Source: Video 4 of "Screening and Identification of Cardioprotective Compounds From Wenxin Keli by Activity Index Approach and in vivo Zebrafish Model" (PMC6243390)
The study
The authors film hearts of living zebrafish larvae that are untreated, given terfenadine (an antihistamine that also blocks the hERG channel), or given terfenadine together with the Chinese botanical medicine Wenxin Keli or its fractions, and measure heart rate and rhythm.

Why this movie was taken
It is the terfenadine-only example, in what the authors call the vertical view; other videos show the side view, the normal group and the Wenxin Keli group. The larva is from the Cmlc2-GFP transgenic line, in which GFP (green) is expressed only in heart muscle. By the general protocol, terfenadine (6 µM) was added at 48 h post-fertilization and the heart was filmed at 72 h by widefield fluorescence, 100 images at 10 or 20 frames per second; the rate used here is not stated. Single panel, no printed clock or scale bar. Playback speed relative to real time is unknown, and the file contains repeated frames.

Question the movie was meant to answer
How does the heart beat, in rate and rhythm, in a larva exposed to terfenadine?

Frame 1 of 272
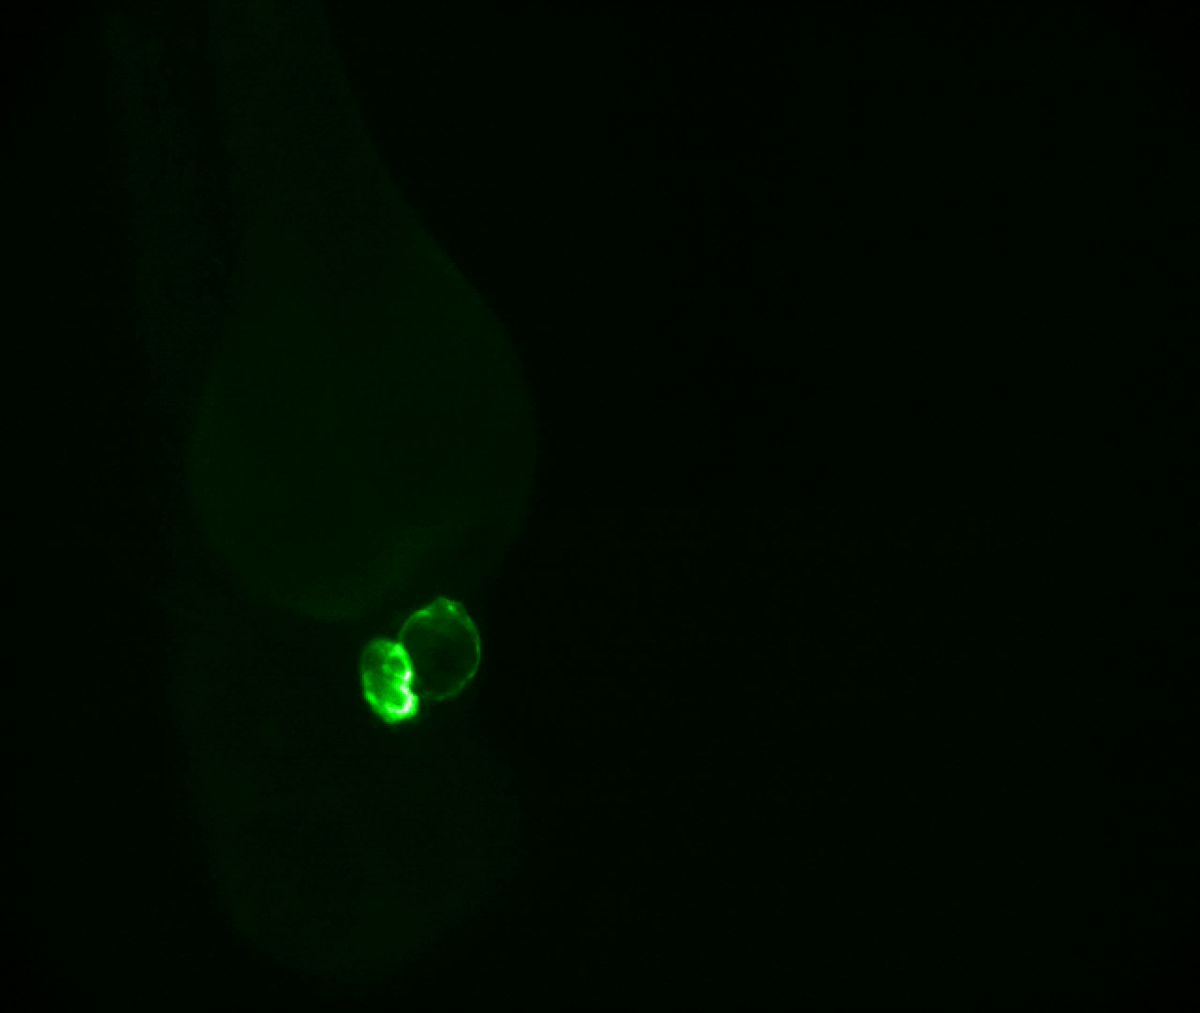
This is the two-chambered heart of a zebrafish larva, lying between yolk and head, with GFP confined to its muscle. The large, thin-walled sac is most likely the atrium, and the smaller, thicker-walled, brighter chamber pressed against it is the ventricle. The ventricle's stronger signal fits a denser muscle wall, and the small ring within it may be muscle around the atrioventricular canal or outflow opening seen end-on.

Normally, pacemaker cells at the venous inlet start each beat. Excitation crosses the atrium, slows at the atrioventricular canal, then sweeps the ventricle, so the chambers contract in turn, one to one. Potassium current through hERG-type channels repolarises the muscle cells and readies them for the next impulse. Terfenadine blocks these channels; in other zebrafish studies such block prolongs the ventricular action potential, slows the heart and can make the ventricle miss alternate atrial beats. The movie tests whether rate and chamber coupling are disturbed here.

At this moment the atrium looks full, its wall stretched thin around a wide lumen, while the ventricle is compact, as if contracted or poorly filled. One frame cannot separate a normal phase of the cycle from lasting atrial distension or a shrunken ventricle, nor reveal rhythm.

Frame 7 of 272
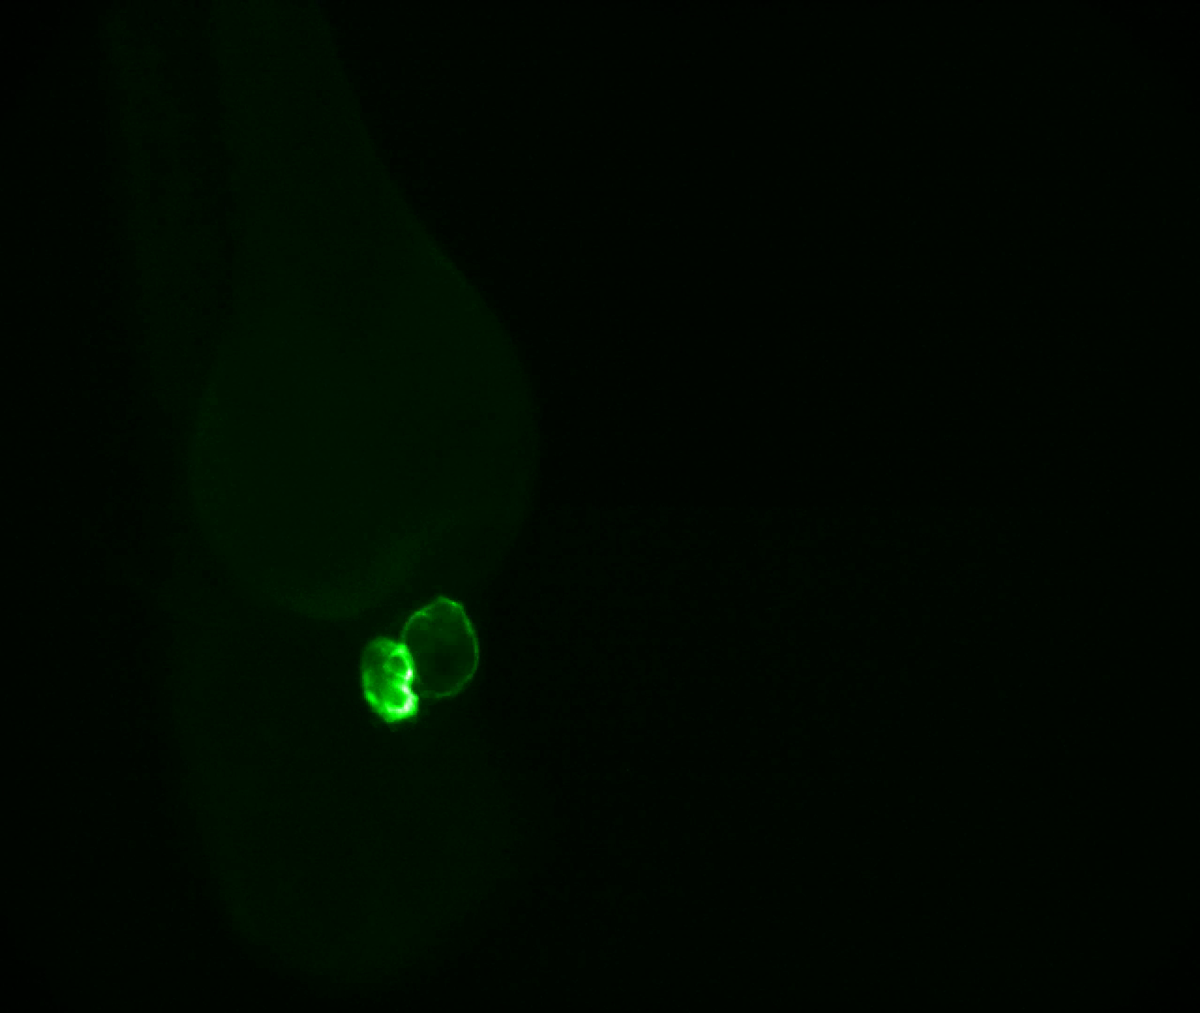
The atrium completes most of one beat, while the ventricle is displaced rather than squeezed. The atrial muscle shortens quickly, narrowing the chamber most at its yolk-side end while the opposite end still bulges; it then relaxes more gradually and is nearly full again now. If that yolk-side end is the venous inlet, this shape would fit a contraction wave starting near the pacemaker region. The atrium can therefore still be excited, contract and refill, so its wide outline in the first frame was largely a filling phase.

As the atrium empties, the ventricular wall facing it bulges toward it by roughly a twentieth of the ventricle's width, then is nearly back by now. The move is outward and keeps time with the atrium, so it is probably the shrinking atrium drawing on the shared wall, or a small filling, not ventricular contraction. No inward squeeze follows yet. The impulse may have been blocked at the atrioventricular canal or met ventricular muscle still refractory, as prolonged repolarisation under hERG block would predict; a weak or late contraction, or one along the viewing axis, could look similar. Blood is unlabelled, so forward flow is not reported.

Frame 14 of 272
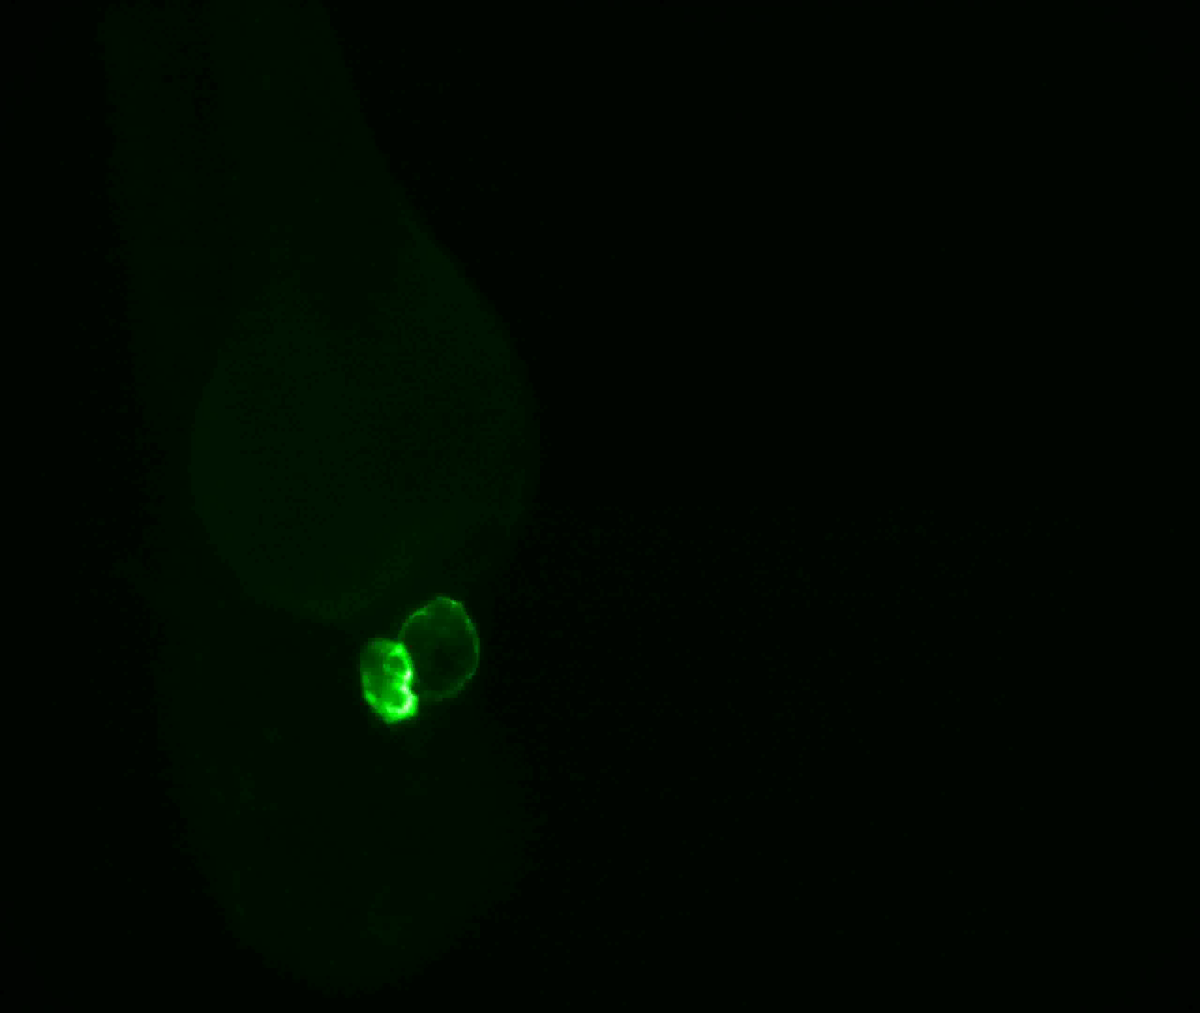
The heart rests between beats: the atrium tops up slightly, its wall moving outward a little, and then holds its full shape with no new contraction. This quiet stretch lasts about as long as the atrial beat before it, though repeated frames and the unknown frame rate prevent converting it into a heart rate. A pause like this is ordinary diastole if short, or a sign of slowed pacemaking if long; the spacing of the next beats will tell.

The ventricle only finishes settling: its atrium-facing wall slips back to its resting line, and the lower part of the chamber clears a little instead of filling in with muscle signal. That is relaxation or passive recoil, so no delayed squeeze is seen following the atrial beat. Simple slowing through the atrioventricular canal is therefore less likely, leaving a blocked impulse, still-refractory muscle or a very weak contraction as the main candidates. Its failure to widen while the atrium is full and relaxed suggests that little blood is passing into it at rest, though one view of an unlabelled lumen cannot show flow.

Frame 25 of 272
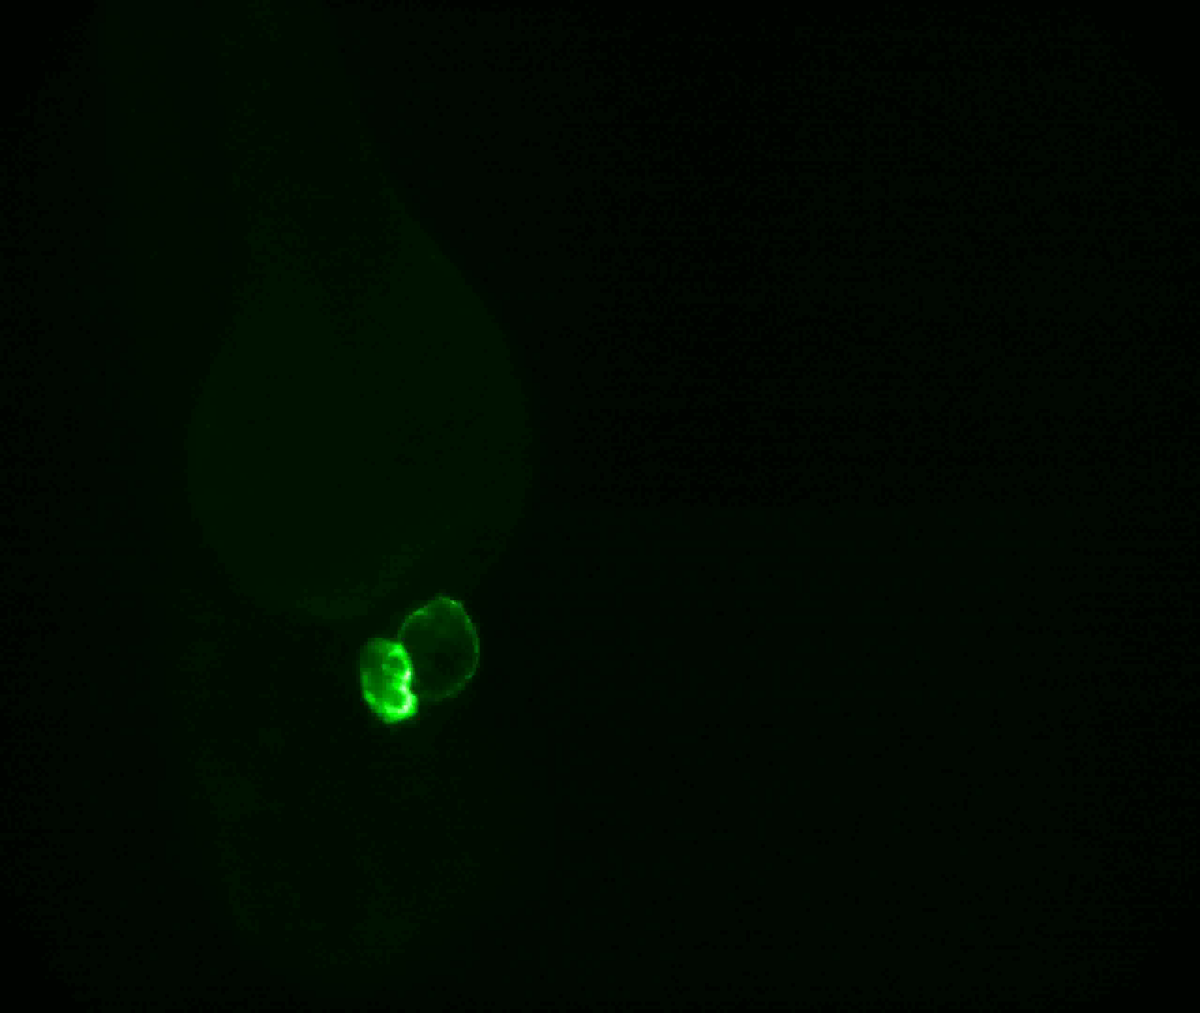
The heart stays at rest: the atrium keeps its full, rounded outline and the ventricle its compact shape, with no contraction visible in either chamber. The pause now outlasts the preceding atrial beat clearly, so long diastole, and with it slowed pacemaking, becomes more likely, though a quick beat between the sampled frames cannot be excluded and one interval does not set a rate.

Because the atrial wall is slack and distended rather than held shortened, the atrium is probably waiting for its next impulse. Either the pacemaker cells fire late or their impulse fails to leave the inlet; hERG block slows the beat in other zebrafish work, but this view cannot separate the two.

The ventricle makes no escape beat of its own during the wait. In zebrafish lacking this potassium channel, ventricular muscle can stay depolarised and silent. A similar state is possible here, but only its response to the next atrial beat can test that.

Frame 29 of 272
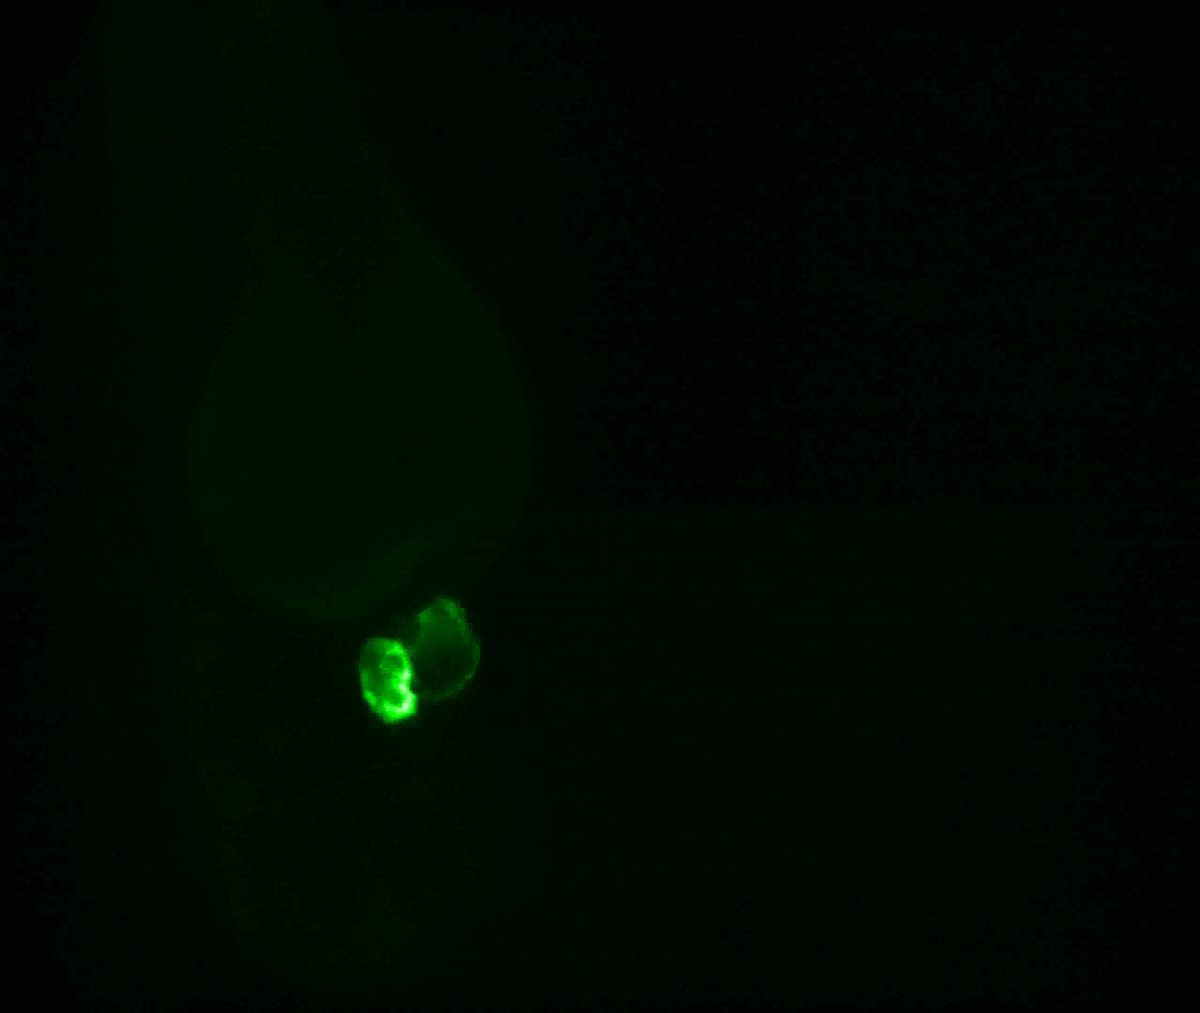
The atrium's long rest ends and its next beat begins. Muscle at the yolk-side end shortens first, pulling in the wall there, especially on the side facing the ventricle, while the far end is still wide and full. The same end led the previous beat, which strengthens the case that excitation enters there, near the venous inlet, and spreads across the atrium in an orderly wave. GFP also brightens over the narrowing part, as expected when labelled muscle bunches up and thickens; it does not report electrical activity or calcium.

The pacemaker therefore still fires and captures the atrium, so the pause was a long diastole rather than atrial arrest. Slow pacemaking or an impulse blocked at the inlet could both explain it, and one interval cannot show whether the rhythm is regular.

The ventricle has barely changed, apart from a slight shift around its inner ring that may be pressure from the atrium. With the atrial wave still under way, its silence is not yet a missed beat.

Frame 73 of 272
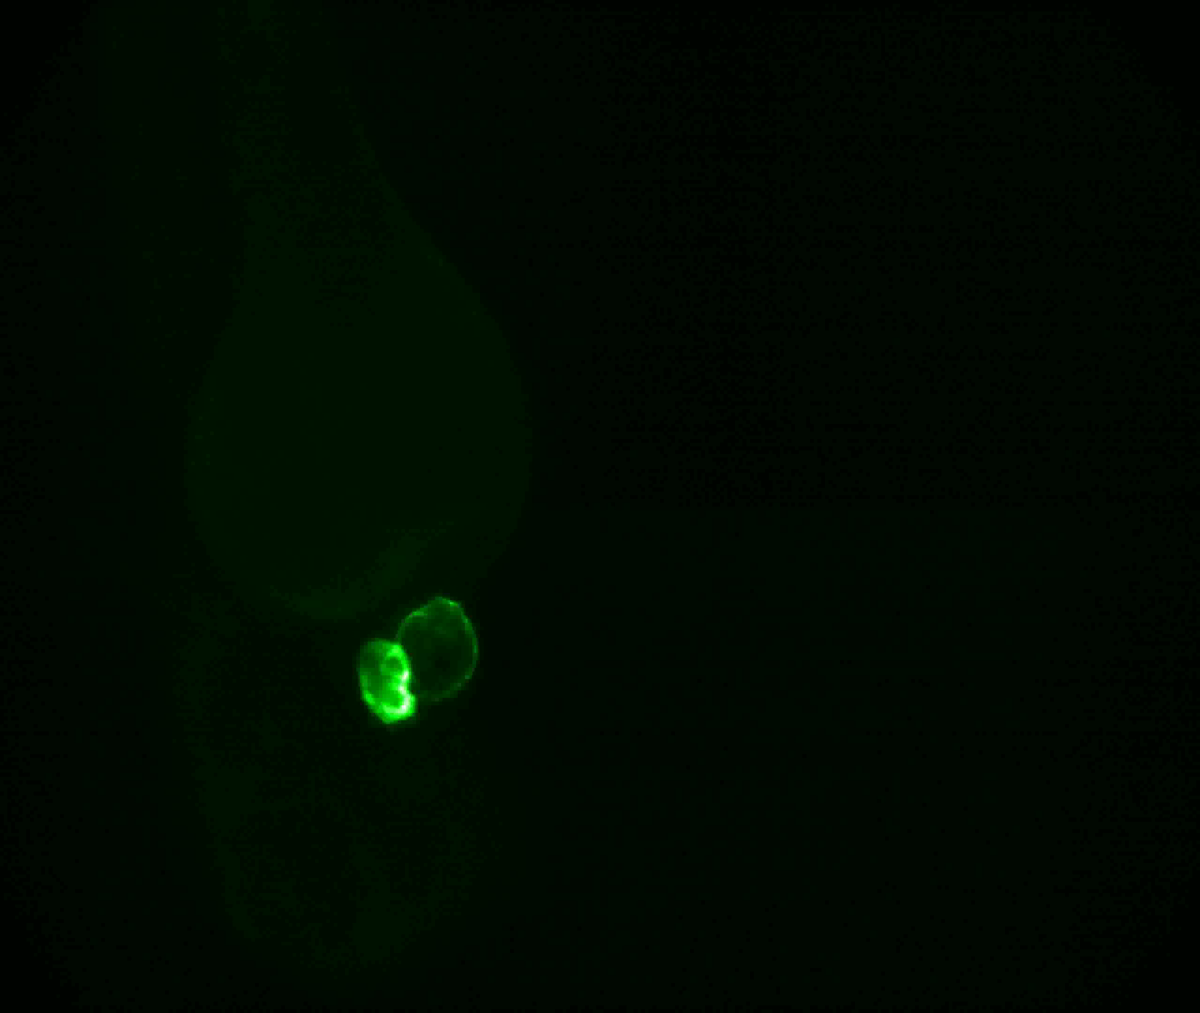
The ventricle answers one of two atrial beats, late and feebly. After the atrial contraction that began at the last note, the ventricular wall facing the atrium stays bulged and slides back slowly, while from about 8 frames after that beat's onset muscle signal fills in the lower part of the chamber, peaks about 13 frames after onset, and holds while the atrium is already full. A change this late, with the atrium at rest, is hard to explain by atrial pull. It fits a slow, weak ventricular contraction, although the outline hardly shrinks and a focus shift is not excluded.

The next atrial beat comes early in that held state, about 22 frames after the last against 27 before it. It pulls the wall only slightly, and the lower chamber clears over the following 10 frames with no new filling-in, so the ventricle relaxes instead of responding. Muscle still depolarised from its previous activation would ignore such an impulse, as in the 2:1 block known from terfenadine-treated and ERG-mutant zebrafish (PMC3620317, PMC3925185); hERG block is a plausible cause here, but no voltage is recorded. The atrium then refills and rests. If the file holds the protocol's 100 images, these intervals mean roughly 60–75 atrial beats per minute at 10 images per second, or twice that at 20.

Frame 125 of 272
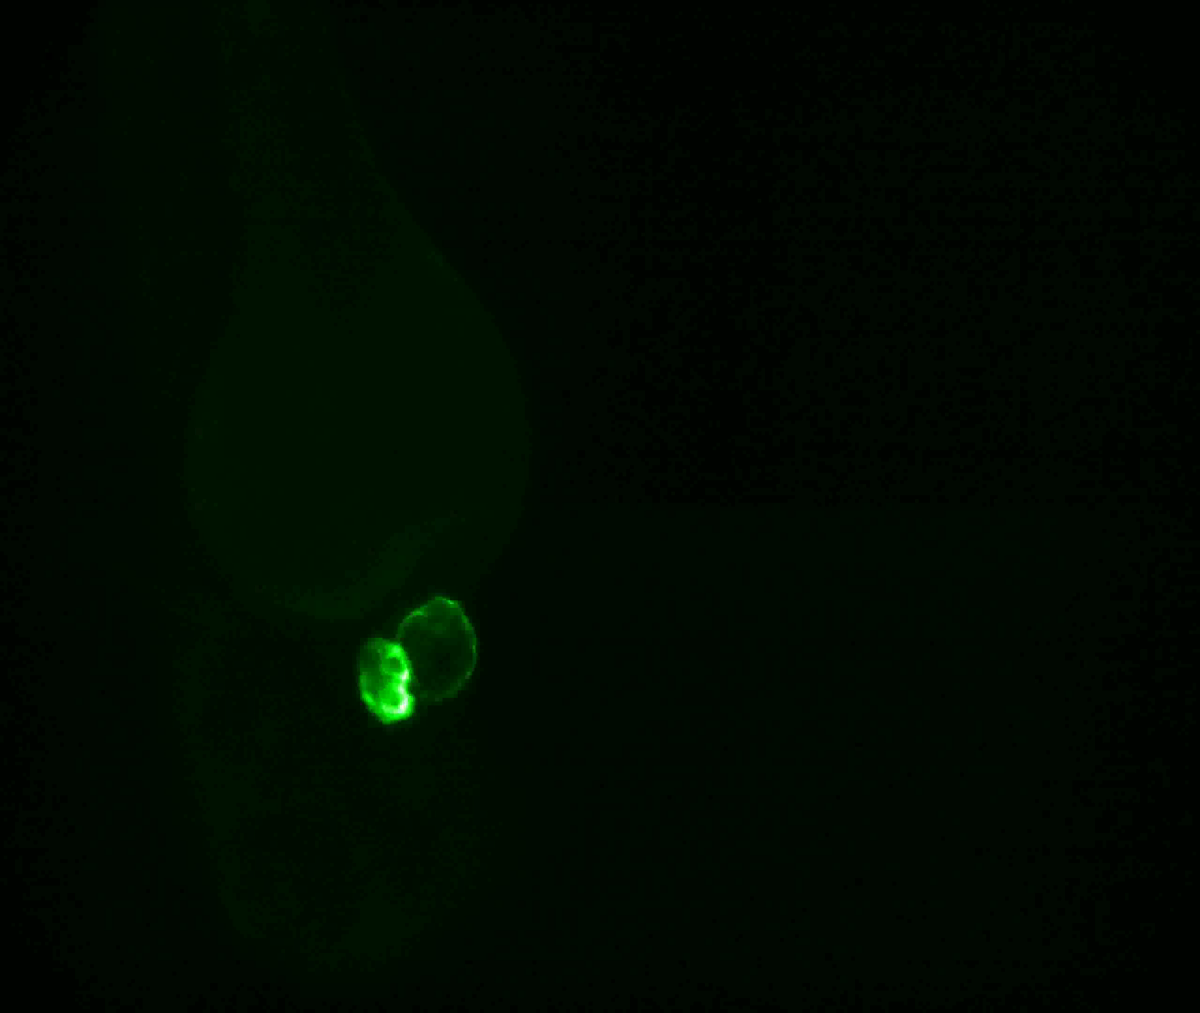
The atrium beats twice and the ventricle responds only to the second. The two atrial contractions start about 28 frames apart, each a yolk-side narrowing followed by quick and then slower refilling to the earlier size, so the pacemaker is fairly steady and the atrial muscle shows no visible weakening or dilation.

After the first of these beats the ventricular wall facing the atrium is only drawn outward and falls back, and the chamber's lower part does not change. After the second, the wall stays displaced, and from about 8 frames after the atrial contraction muscle signal fills the lower chamber, peaking about 14 frames after it; the ring stands out more, and the lower half of the ventricle narrows by about 3%. The atrium is full and quiet by then, so this delayed, inward change looks like a feeble ventricular contraction, still held now. It repeats the one seen two and three atrial beats earlier in the series: the ventricle has now answered one beat and missed two before answering again. That is a 3:1 gap, which fits muscle slow to recover its excitability, as prolonged repolarisation under hERG block would cause. Intermittent failure at the atrioventricular canal would look the same, and GFP reports muscle position, not excitation.

